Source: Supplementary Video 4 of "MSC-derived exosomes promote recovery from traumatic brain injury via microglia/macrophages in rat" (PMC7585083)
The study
The authors inject exosomes from human adipose mesenchymal stem cells into the brain ventricle of rats with a weight-drop brain injury, follow recovery, and ask where the exosomes go and what they do to brain cells.

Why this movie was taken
It is one of five videos of exosome uptake in culture. Cortical neurons from adult male Sprague-Dawley rats were cultured for 14-20 days until glia appeared, giving a mix of neurons, astrocytes, microglia/macrophages and oligodendrocytes. Exosomes stained with the membrane dye CM-DiI (red) were added and the cells imaged for 24 h on a Cytation 5 reader. Grey is the transmitted-light image; no cell-type marker is visible. Single panel; printed clock 0:00:00 to 24:00:00 (22 frames, interval not stated); scale bar 300 µm. White and yellow circles mark selected cells; the available text does not explain the colours or how this video differs from the other four.

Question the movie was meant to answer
Do the different cells in the mixed culture acquire DiI signal, which ones, and how does it change over time?

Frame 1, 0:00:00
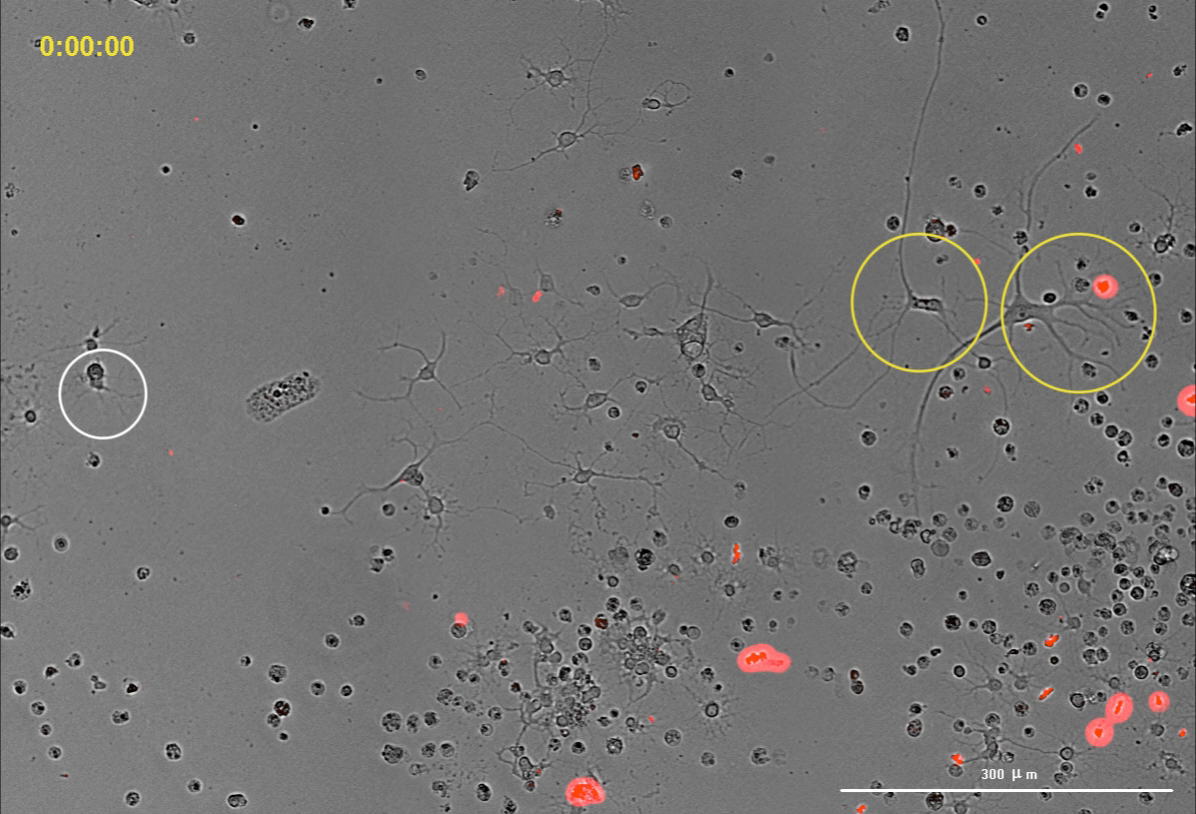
This is a mixed culture of adult rat cortex, in which neurons share the dish with glia that differ in their capacity to take up material. Large multipolar cells in the yellow circles send out tapering branches and processes hundreds of micrometres long, so they are probably neurons. Smaller cells with short, fine, branched arbors could be glia or small neurons, and shape alone cannot decide. The many round, granular cells, densest in the lower half, may be dying cells, debris or loosely attached microglia/macrophages.

Exosomes are lipid-bilayer vesicles, usually about 30-150 nm across, that cells can endocytose, phagocytose or fuse with. CM-DiI sits in their membrane, so dye accumulating in a cell would suggest uptake, although it can also come from free dye, dye aggregates or membrane-to-membrane transfer.

At time zero, the process-bearing cells have taken up little or no detectable dye: the circled somata and their branches look unlabelled. The signal is mostly in compact particles and intense, haloed clumps, far too large to be single exosomes and probably aggregates of vesicles or dye. A few particles touch small cells, and some round cells contain faint dye, but contact is not internalization, and autofluorescence could explain the faint signal. This is the baseline for judging later uptake.

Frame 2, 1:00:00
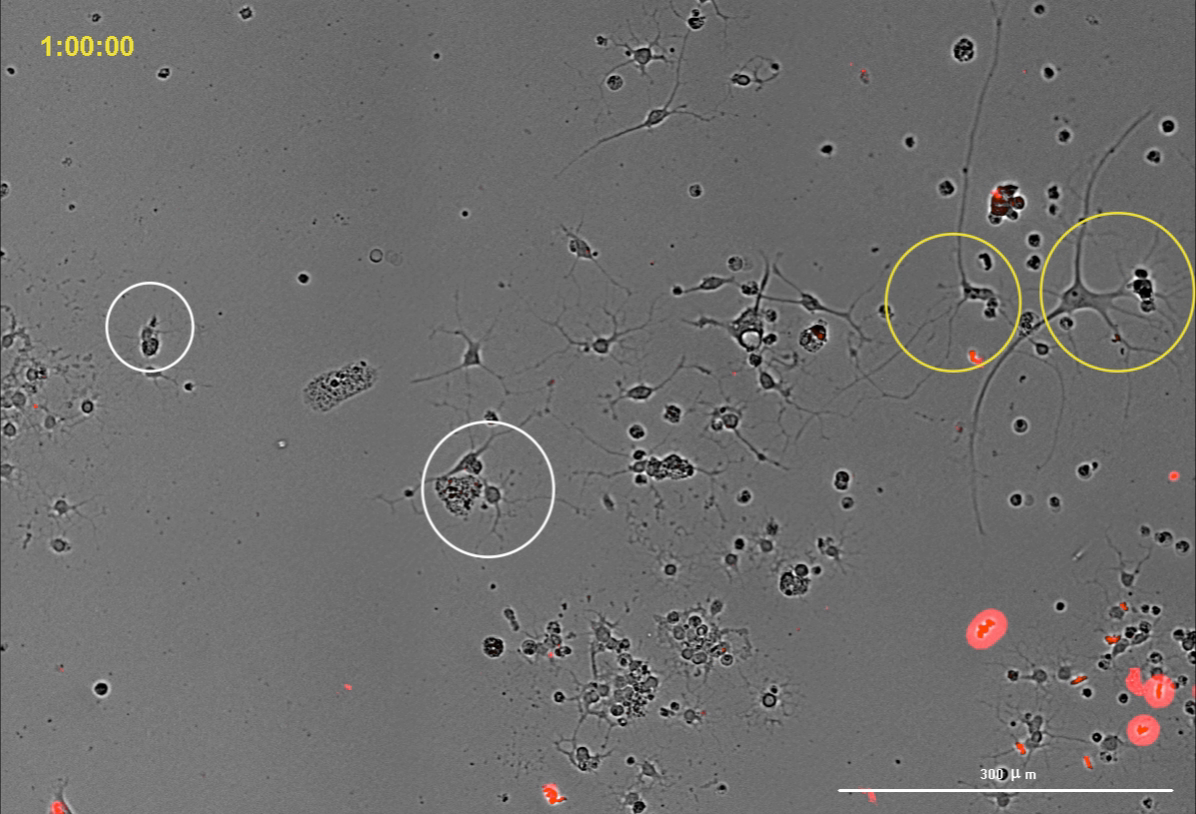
Within the first hour the round cells prove to be loosely attached. More than half of those scattered across the lower half have left, and many that remain sit in tight clumps on or beside process-bearing cells, as in the new white circle, where a granular mass presses against two branched cells. Microglia/macrophages crawling toward neighbours and debris could produce such clustering. The whole field also jumps by about 50 µm in this hour, so the dish was probably moved, and the disturbed medium may have carried off much of the loose material. The anchored neurons keep their arbors.

The first candidate uptake is in these round, granular bodies: one near the central group of branched cells and a clump above the yellow-circled neurons carry compact CM-DiI signal. The clump lies where a pair of round bodies already held faint signal at 0 h, so at most it has gained label. Phagocytosis of exosome aggregates would fit, although dye stuck to the surface would look the same. The probable neurons' somata remain unlabelled. The haloed clump over one arbor has gone, and a particle lies near the other neuron's processes, so these contacts are not yet evidence of neuronal uptake.

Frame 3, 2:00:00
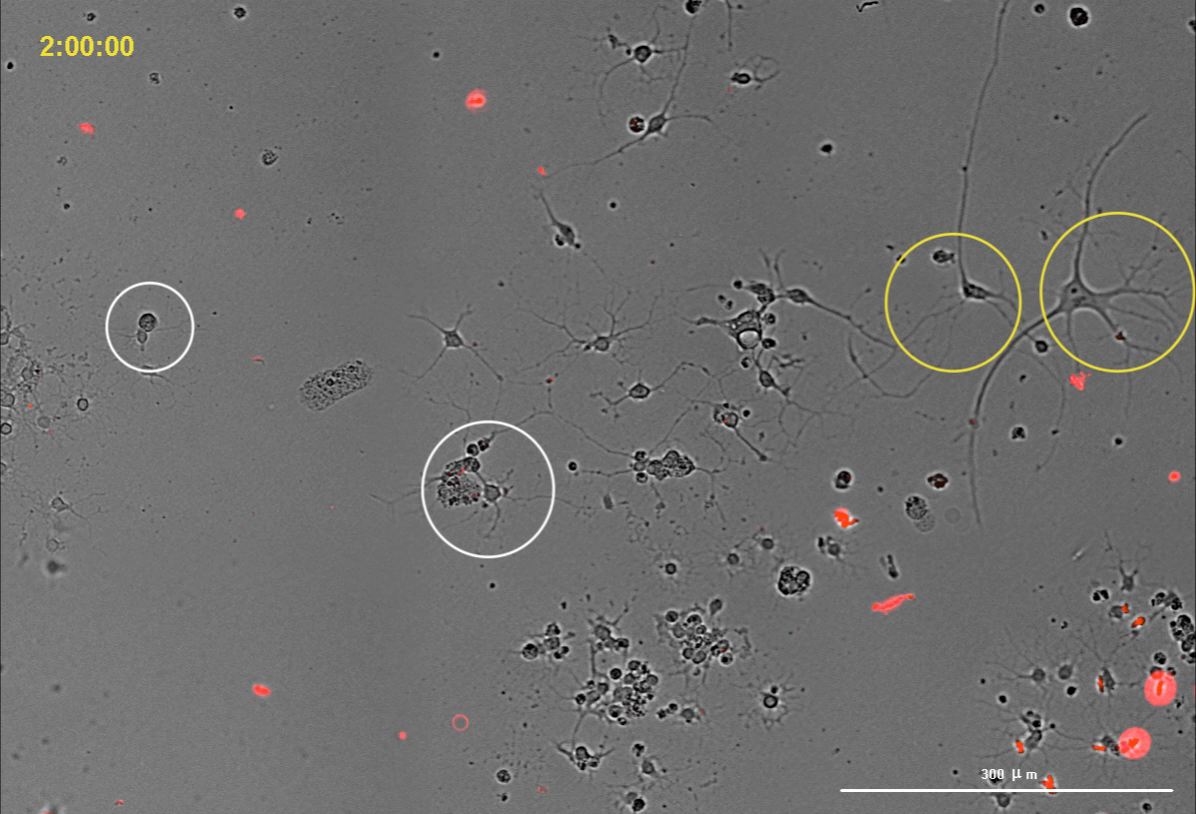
Over the second hour the neurons hold their arbors while many loose round bodies leave them. The dark clump on the right yellow-circled neuron's dendrites is gone, exposing fine branches, and the left neuron's soma is clear apart from a round body above it. These bodies were therefore resting on the neurons, not bonded to them. Whether they crawled off or were carried by medium cannot be told at hourly sampling.

Both round bodies I named as first uptake candidates have also gone from their places, so neither can be followed as evidence of uptake. New aggregates drifting across the field show that much dye is still free.

The more informative signal is what stays. A dark, faintly labelled speck remains on a lower dendrite of the right neuron, and compact CM-DiI persists against a small branched cell at lower right. Adhesion or early endocytosis could explain either. Faint signal also marks the granular mass in the lower white circle, possibly phagocytic. Neuronal somata remain unlabelled.

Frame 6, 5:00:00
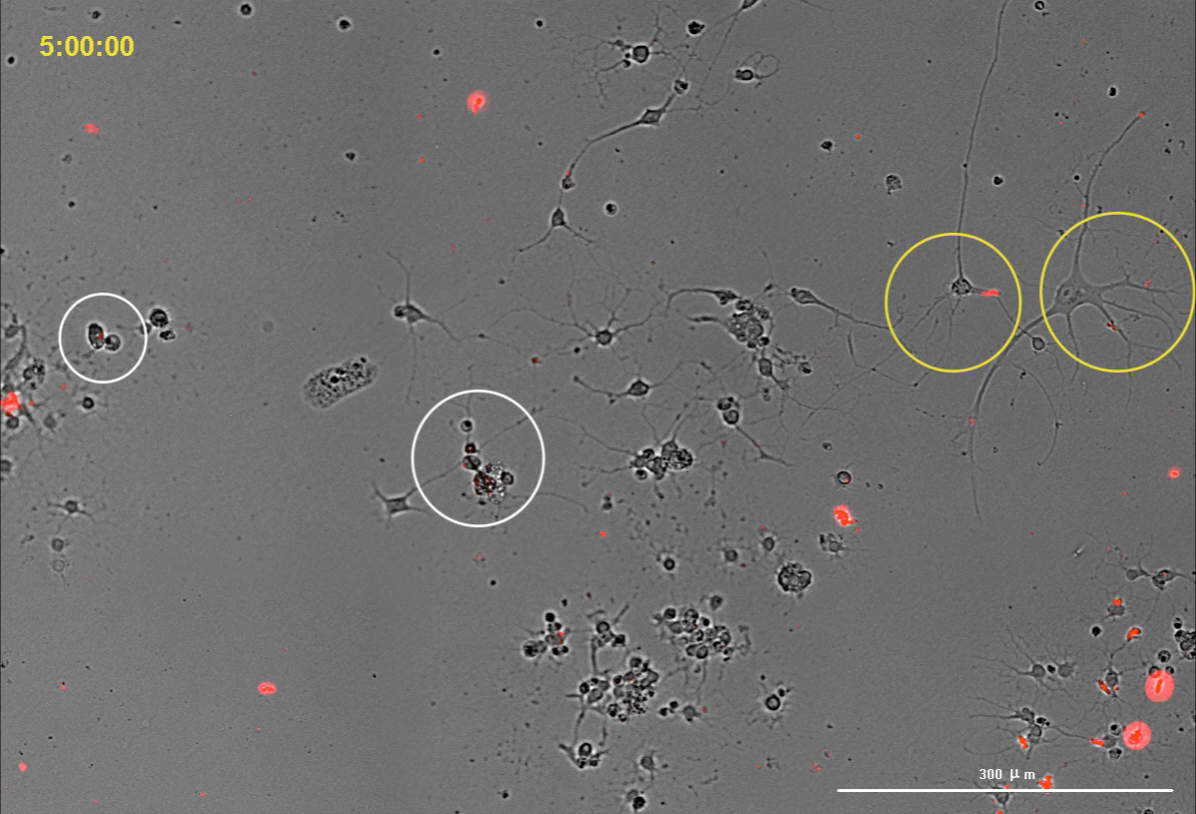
Some small branched cells, probably glia, now appear to hold on to the dye. In the lower-right group, compact CM-DiI stays with individual cells over three hours while they shift and reshape, and its position around two somata changes. That favours firm binding or engulfment over chance contact, though surface attachment is not excluded.

The granular mass in the lower white circle and the round bodies above it roughly double their signal, while a branched cell beside them crawls clear. Phagocytes concentrating aggregates in lysosomes would fit; so would dying cells adsorbing dye. In the left white circle, a small unlabelled branched cell bearing a round body keeps its fine processes to 4 h. At 5 h dark round bodies crowd its place, two more lie about 45 µm off with a labelled fleck between them, and its branches have faded. Phagocytic attack, degeneration or retraction could explain this. Near the top, a small motile cell reaches a bipolar cell's process, and a faintly labelled body then lies between them.

The neurons change little. Specks persist on the right neuron's dendrites and long lower process, suggesting adhesion or local endocytosis. An aggregate beside the left neuron's soma is new at 5 h, so it is contact only. Neither soma shows diffuse label.

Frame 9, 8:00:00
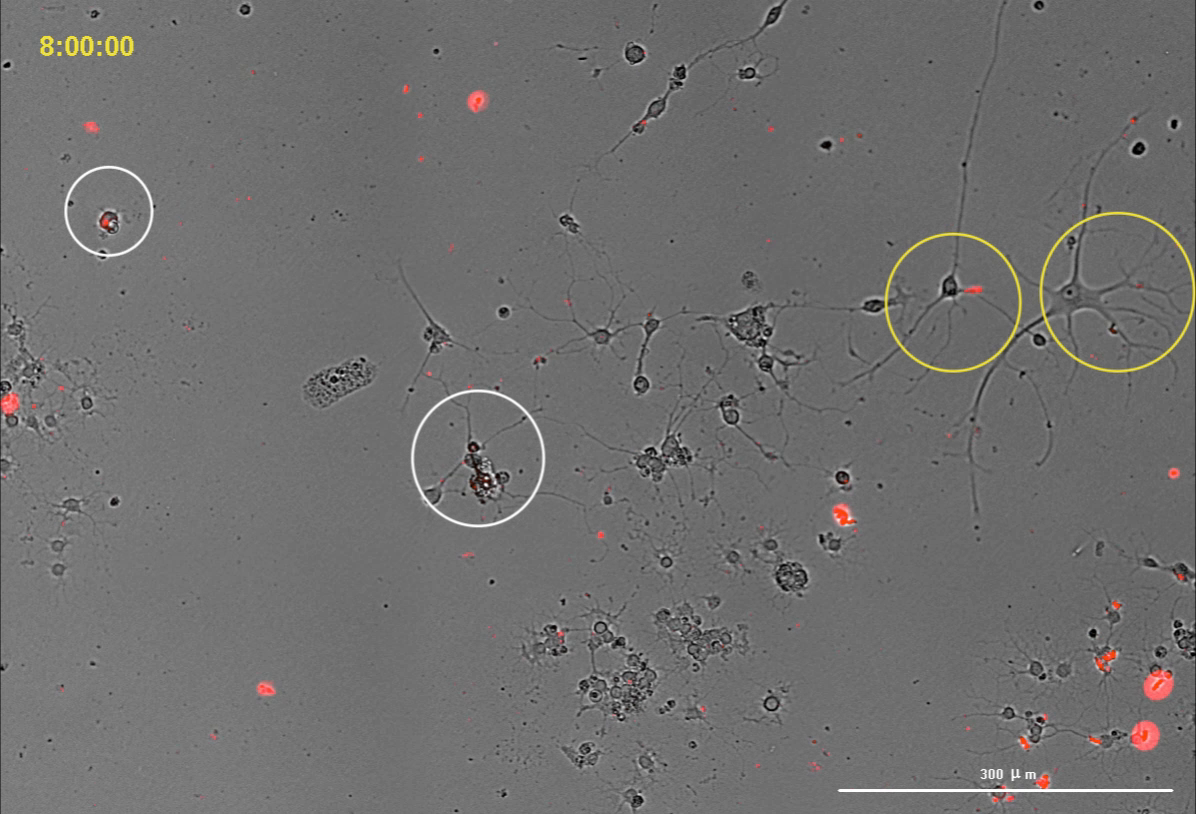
A motile cell in the left white circle now gives the strongest evidence of uptake so far. It starts as dark, rounded bodies with little CM-DiI, spreads short ruffled processes by 6 h, then travels roughly 100 µm away from the neighbouring cluster with a bright compact deposit that stays within its outline, beside a clear vacuole-like spot. Nearby specks stay put, so flow alone is unlikely. This behaviour suits a microglial cell/macrophage that has engulfed dye and is concentrating it in phagosomes or lysosomes, although identity and internalization remain inferred. The branched cell that had lain beside its starting point is reduced to beaded remnants, so this cell may also have cleared debris, which was not seen directly.

Near the top, the labelled round body slides about 80 µm along the bipolar cell's process as that process shortens, ending against the soma. Among the lower-right branched cells, dye that was spread over neighbours gathers into several patches around one soma. Both fit cells that hold their cargo as they move. The branched cell that had left the lower white circle returns to the labelled mass.

The left neuron's aggregate, which I called contact only, persists for three hours and follows its soma's small shift, suggesting attachment. Neither neuronal soma shows diffuse label.

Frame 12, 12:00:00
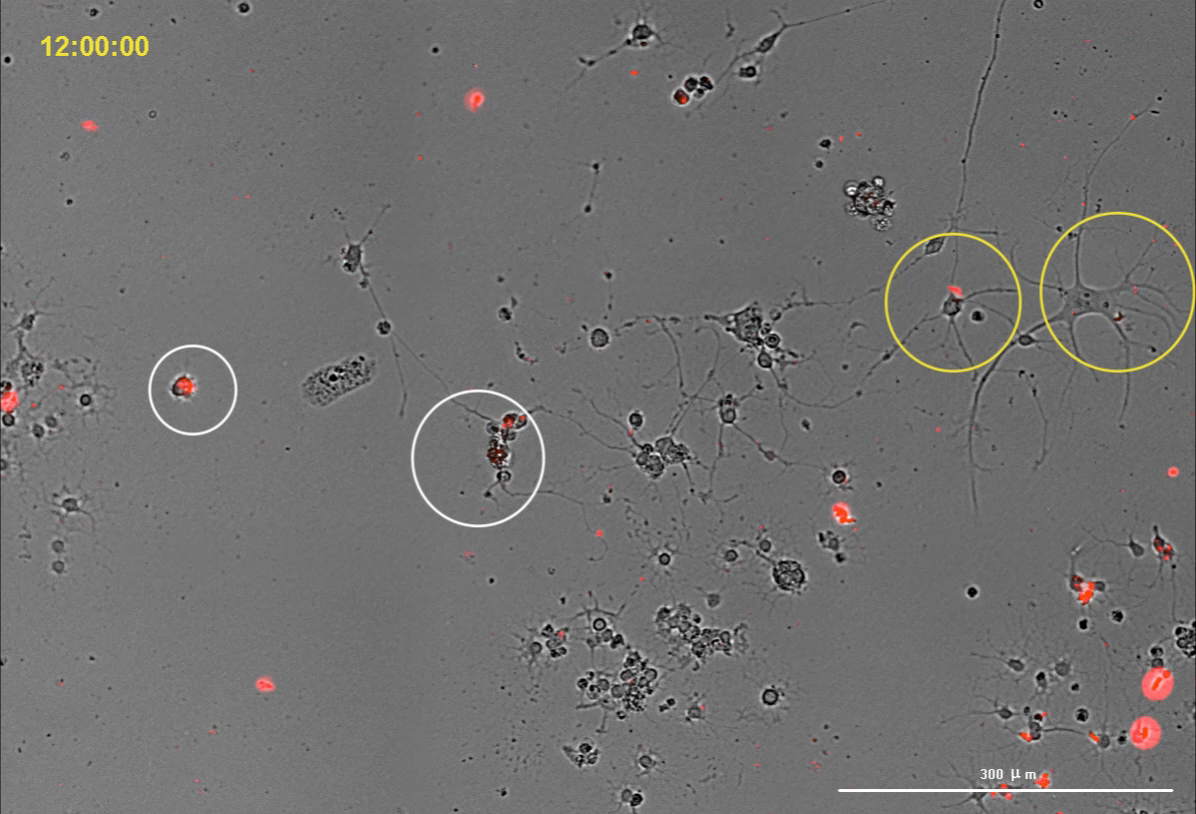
The motile left white-circled cell strengthens the case for uptake. It elongates and extends processes, turns back, then rounds up, yet CM-DiI stays with it over more than 200 µm of travel while nearby aggregates stay put. The label occupies several patches at 10 h and a compact mass by 12 h. This fits a microglial cell/macrophage carrying engulfed dye in phagosomes or lysosomes, although tight surface binding is not excluded.

In the lower white circle, round cells gather on the granular mass and its signal roughly doubles, with some cells clearly labelled from 11 h, possibly by taking up aggregates or phagocytosing labelled debris. At lower right, a branched cell shifts position with its bright cargo.

The left neuron's aggregate moves from beside the soma onto its upper edge by 10 h and stays there, favouring attachment without showing entry. Neither circled neuronal soma shows diffuse label. A central multipolar cell loses its arbor between 11 and 12 h, leaving a round body and beaded remnants; retraction or degeneration could explain this. Its soma held at most a faint speck beforehand, though small deposits lay along its branches. In the same hour the labelled bipolar cell near the top rounds up and loses its long lower process.

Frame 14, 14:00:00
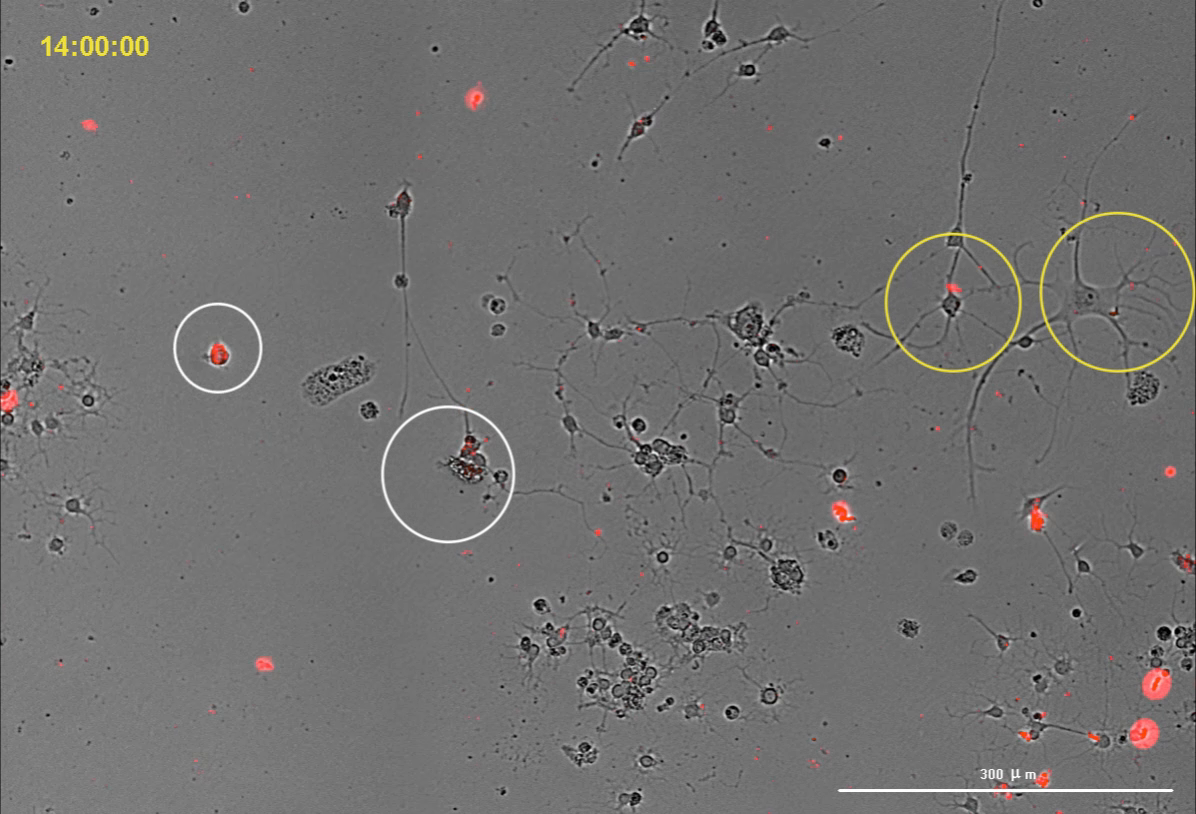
Labelled cells remain active, which argues that CM-DiI marks living cells and not only dying bodies adsorbing dye. Near the top, a faintly labelled round cell leaves its partners by 13 h and spreads into a bipolar shape by 14 h, keeping its dye. The lower-right branched cell crawls steadily, roughly 70 µm, with its bright cargo and extends a long process. Both behaviours fit motile glia, perhaps microglia, carrying endocytosed or tightly bound dye.

The left white-circled cell meets a mostly unlabelled round body at 13 h and is alone again at 14 h, so lasting engulfment or transfer is not shown. The lower white-circle mass compacts and puts out a ruffled edge, its signal now in flecks.

A small cell moves onto the left neuron's upper process near the stationary aggregate, yet neither neuronal soma gains diffuse label. Where the central arbor vanished, small cells again bear branches, making reversible retraction more likely than degeneration, unless newcomers replaced the original cell.

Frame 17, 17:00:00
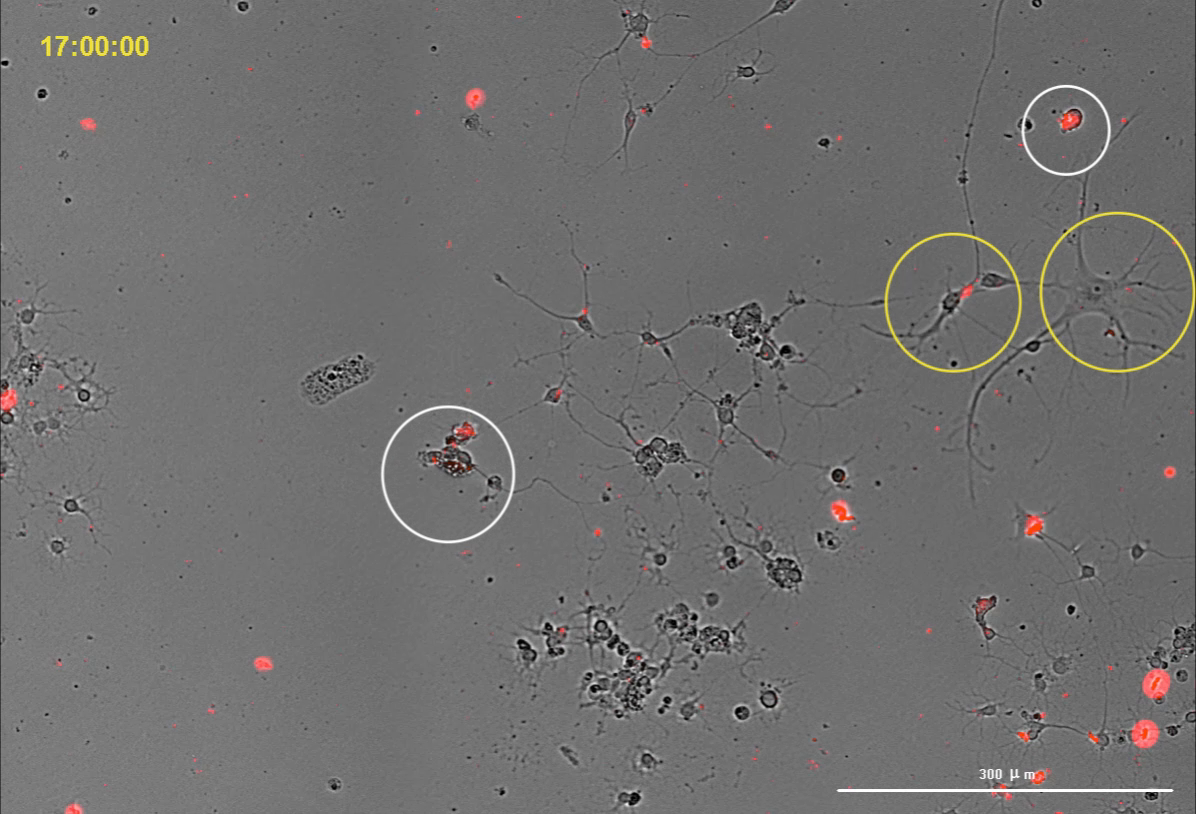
Branched cells now visibly gather dye. Near the top, two aggregates come closer to a multipolar cell, the nearer gap falling from about 30 to 20 µm between 14 and 16 h. By 17 h both have left their places and one larger deposit sits at the soma's edge. Centrally, a deposit that had lain still on a branch since 8 h likewise ends against the soma of a branched cell by 15 h. Traction along fine processes probably explains both, so acquisition is not confined to compact wandering cells, though entry is not shown.

The small cell on the left neuron's upper process slides down to the aggregate by 15 h, then turns toward the right neuron. The CM-DiI deposit remains on the soma's edge, stretched between the two cells by 17 h, as adhesion to both membranes would explain. Neither circled soma shows diffuse label.

The labelled bipolar cell above the lower white circle disappears with its long processes after 15 h. At 16 h a brighter labelled body lies about 210 µm away near their lower end, and joins the granular mass by 17 h. Rapid retraction could explain this, but a new arrival is possible. The lower-right cell elongates, then returns and spreads with its cargo. The left white-circled cell is gone at 17 h; the newly circled body lies roughly 800 µm away, so it is another cell or one that floated there.

